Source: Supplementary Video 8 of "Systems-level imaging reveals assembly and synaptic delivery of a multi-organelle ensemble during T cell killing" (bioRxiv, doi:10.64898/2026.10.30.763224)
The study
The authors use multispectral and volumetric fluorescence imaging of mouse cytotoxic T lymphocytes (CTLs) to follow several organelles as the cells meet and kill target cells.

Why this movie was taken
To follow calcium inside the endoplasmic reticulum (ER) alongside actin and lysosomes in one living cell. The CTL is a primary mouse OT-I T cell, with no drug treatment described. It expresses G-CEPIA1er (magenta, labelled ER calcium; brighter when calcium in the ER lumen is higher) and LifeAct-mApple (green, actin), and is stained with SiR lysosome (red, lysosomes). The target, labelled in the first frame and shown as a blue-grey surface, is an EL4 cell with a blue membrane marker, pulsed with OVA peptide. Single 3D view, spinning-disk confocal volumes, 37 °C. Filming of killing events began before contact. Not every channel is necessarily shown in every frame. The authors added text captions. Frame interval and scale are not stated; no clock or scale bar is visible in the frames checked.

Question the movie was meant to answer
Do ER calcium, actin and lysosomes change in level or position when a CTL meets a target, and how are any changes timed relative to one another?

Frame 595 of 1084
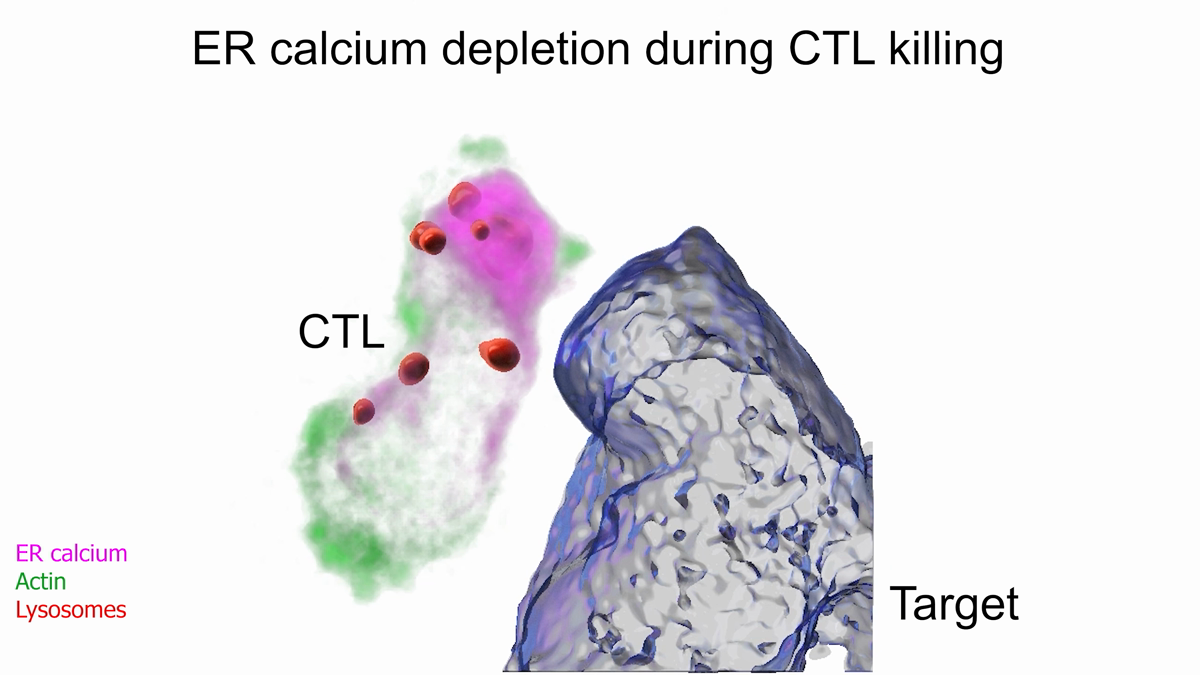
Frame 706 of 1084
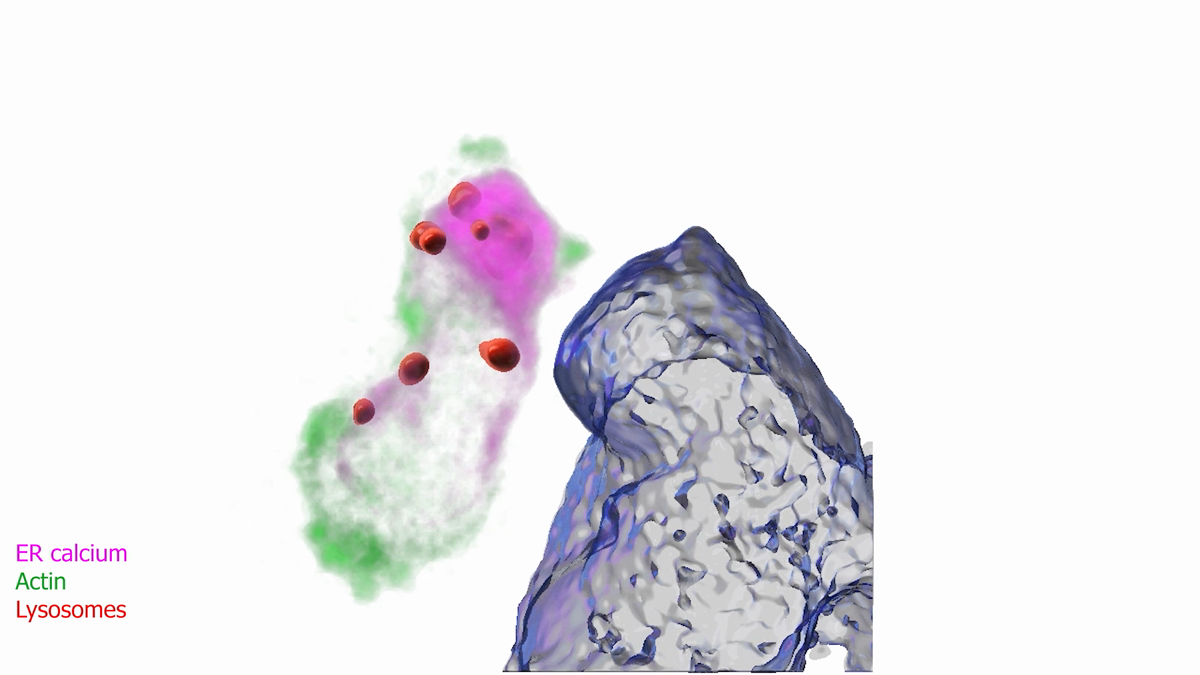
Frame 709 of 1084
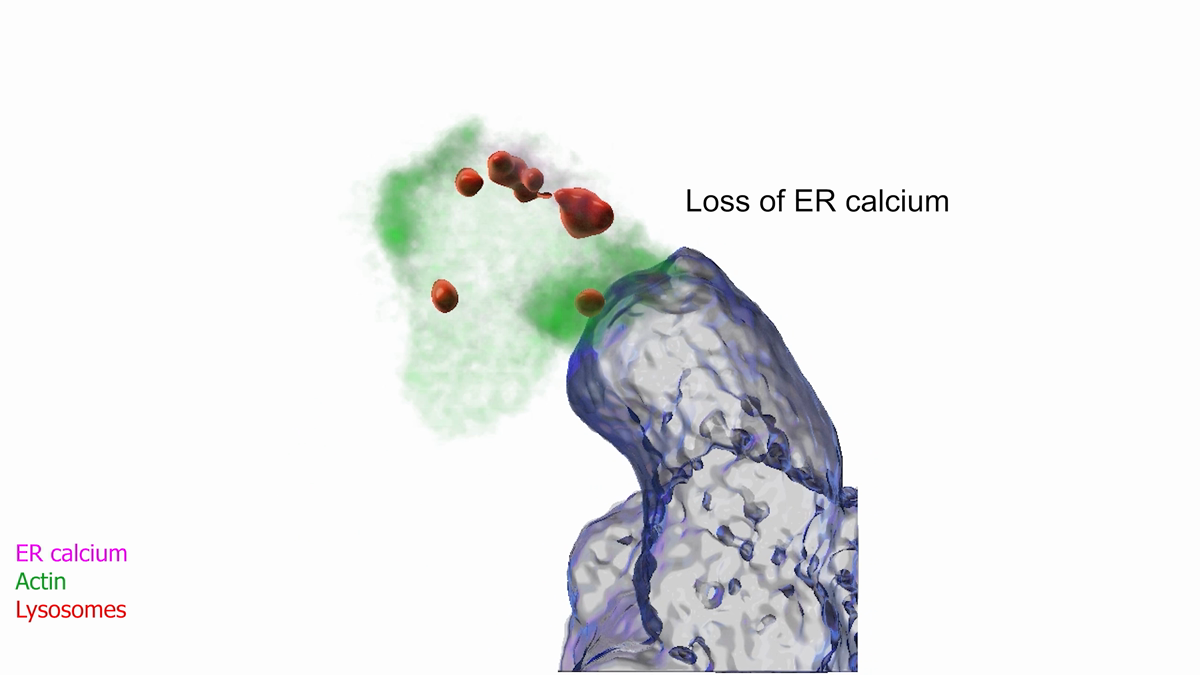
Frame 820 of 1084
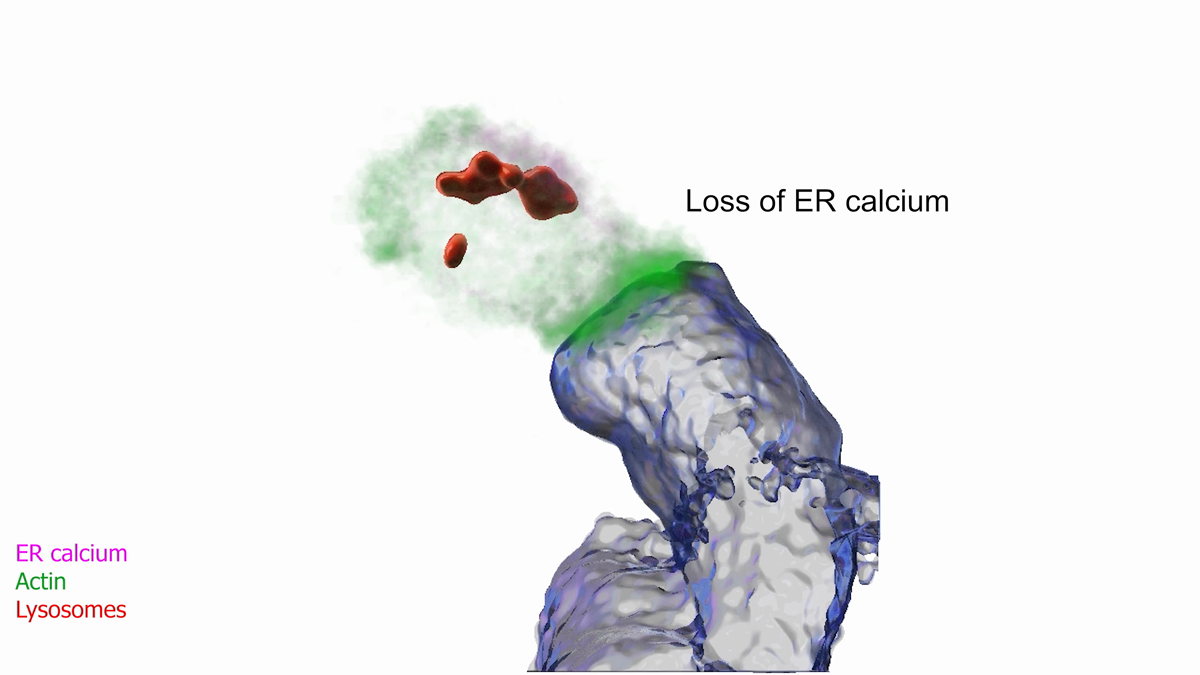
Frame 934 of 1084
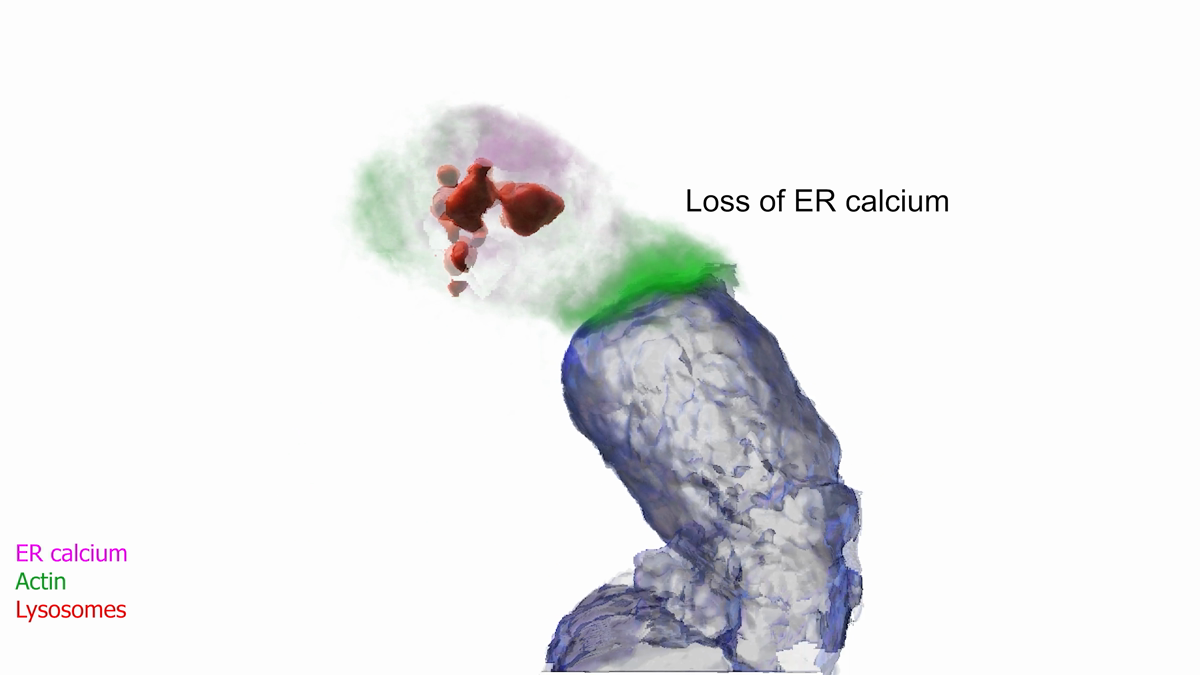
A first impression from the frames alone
ER calcium signal is lost across the whole CTL at early contact, before bulk lysosome delivery. Seen: in the first time point after engagement, displayed G-CEPIA1er drops from a strong signal filling the ER-rich end to a faint trace beside the lysosomes, and it stays low at the next time point. LifeAct is already enriched at the contact, while most lysosomes are still distant. Known: IP3 receptors release ER calcium after TCR signalling. Inference: the near-complete, cell-wide and sustained loss suggests a store emptied as a whole, not only near the synapse, and keeping STIM1-Orai1 entry on before granules move. It could gate later organelle clustering. The actin overlay, display thresholds and one unstated jump in time limit how completely the store can be said to empty.

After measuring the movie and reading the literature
Killer T cell's calcium store dims at contact
In the one killer T cell shown, the calcium-reporter signal in its internal store falls by about 45%, not almost to nothing as the movie's rendering suggests, when it engages its target, then partly recovers within about 90 seconds; the authors already report and plot this.

What cannot be tested comes first. This is one cell and one engagement. It has no calcium-insensitive ER label, I found no peptide-free control for it, and the authors' other three cells are not shown. A calcium cause is therefore likely rather than proved.

A killer T cell must switch on calcium signalling before it moves its lytic granules to the target. The first reader saw the ER calcium reporter almost vanish at engagement and suggested that the whole store empties and stays empty.

The drop is real in 1 of 1 cell, but its size and duration are misread. It falls at one cut, between frames 705 and 707; the quoted frames are held stills of two volumes. The movie has seven volumes, which I match to the seven points 45 s apart in Fig 5b. Displayed reporter falls to about 0.07 of its starting value, or 0.02 to 0.15 depending on method. The authors' integrated raw signal reads about 0.545, then 0.62 and 0.72. The rendering hides much of the rest: adding the actin layer to the unchanged first volume nearly halves displayed magenta. The raw panel shows reporter throughout the cell body at the low point. The low lasts one volume, although signal never regains its starting level.

The best explanation is ordinary: part of the ER store is released on target recognition, and it partly refills. Recovery argues against bleaching, and whole-volume integration against simple redistribution. Cell rounding under an actin-based mask could contribute. An ordinary ER label in another cell stays visible at contact, but its displayed level varies too much to serve as a control. The release channel, STIM1 and ORAI1 are established biology, not imaged here.

The order is broadly right. Most lysosomes are distant at the drop, but about 19% of lysosome pixels then lie near the target, falling to none before the later delivery reaches 43%.

The paper already says this: about a 50% decrease before lysosome clustering, recovering to about 70%. It also shows thapsigargin recruiting organelles to the centrosome without delivering them. The nearest other paper opened, PMC10641176, covers store depletion and refilling in Jurkat cells.

Two residues remain: Figs 5a and 5b place time zero one volume apart, and the rear ER pool seems to dim most, a one-cell impression. Neither is a new finding, and I score it low.

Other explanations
1. Rendering alone, no real fall: about 3%. For: display gives 0.02 to 0.15 where the trace reads 0.545. Against: raw panels and trace show a fall. Rendering does explain the apparent near-emptying (about 95%).
2. Shape, mask or z-sampling error as the cell rounds: about 12% as main cause. For: the cell shortens between the two volumes and the mask is an Otsu threshold on actin, whose distribution changes then. Against: integration covers the volume, surviving signal lies inside the outline, and signal recovers while the cell stays rounded.
3. Reporter pH or other optical change: about 4%, untested.
4. Bleaching: about 1%; a one-step loss with recovery is the wrong shape.
5. Loss only near the synapse: disfavoured in this cell, because the ER-rich end away from the later contact dims most by eye. That same unevenness means 'emptied as a whole' is not shown.

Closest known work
Source preprint 10.64898/2026.10.30.763224 (opened; no PMC id): same cell, same fall, same order, quantified. Nothing of the first reader's finding is left as new.
PMC10641176 (opened by keyword passages), nearest other paper opened: Jurkat T cells, STIM1/STIM2 knockouts, antigen-evoked calcium oscillations. Same: an ER CEPIA reporter in T cells, and a model in which agonist first depletes ER calcium and then triggers CRAC entry. Differs: the CEPIA passages I saw use cyclopiazonic acid, not target contact; no primary CTL, killing or organelle positions. What the preprint adds over it is the timing against lysosomes in a killing CTL.
PMC12071366 (opened; keyword searches gave no passage): abstract opening only, SERCA levels and ER stores in Jurkat cells.
PMC2791175 (opened; no passage): abstract opening only, OT-I signal strength and granule recruitment.
PMC4440397, PMC3690356, PMC7468131 (not opened; search openings only): state that TCR stimulation depletes ER stores and triggers STIM1-dependent entry.

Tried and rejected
Simple magenta index: rejected as an amount because the actin overlay alone moved it from about 10,834 to 6,100. Automatic CTL mask: captured the target at 825 and 929, and gave a milder low point (0.154) and recovery (0.378) than later masks. One script error, rerun in a check. Hand-drawn regions clip some CTL edge, so a separate generous-box measure with four cut-offs was run and agreed. Video 4 orange index: not calibrated. Video 7: no calcium signal. Figure pixels could not be loaded, so Fig 5 values are read by eye. Literature searches gave no earlier ER luminal calcium movie of a killing CTL, but from openings only, so absence is not shown.

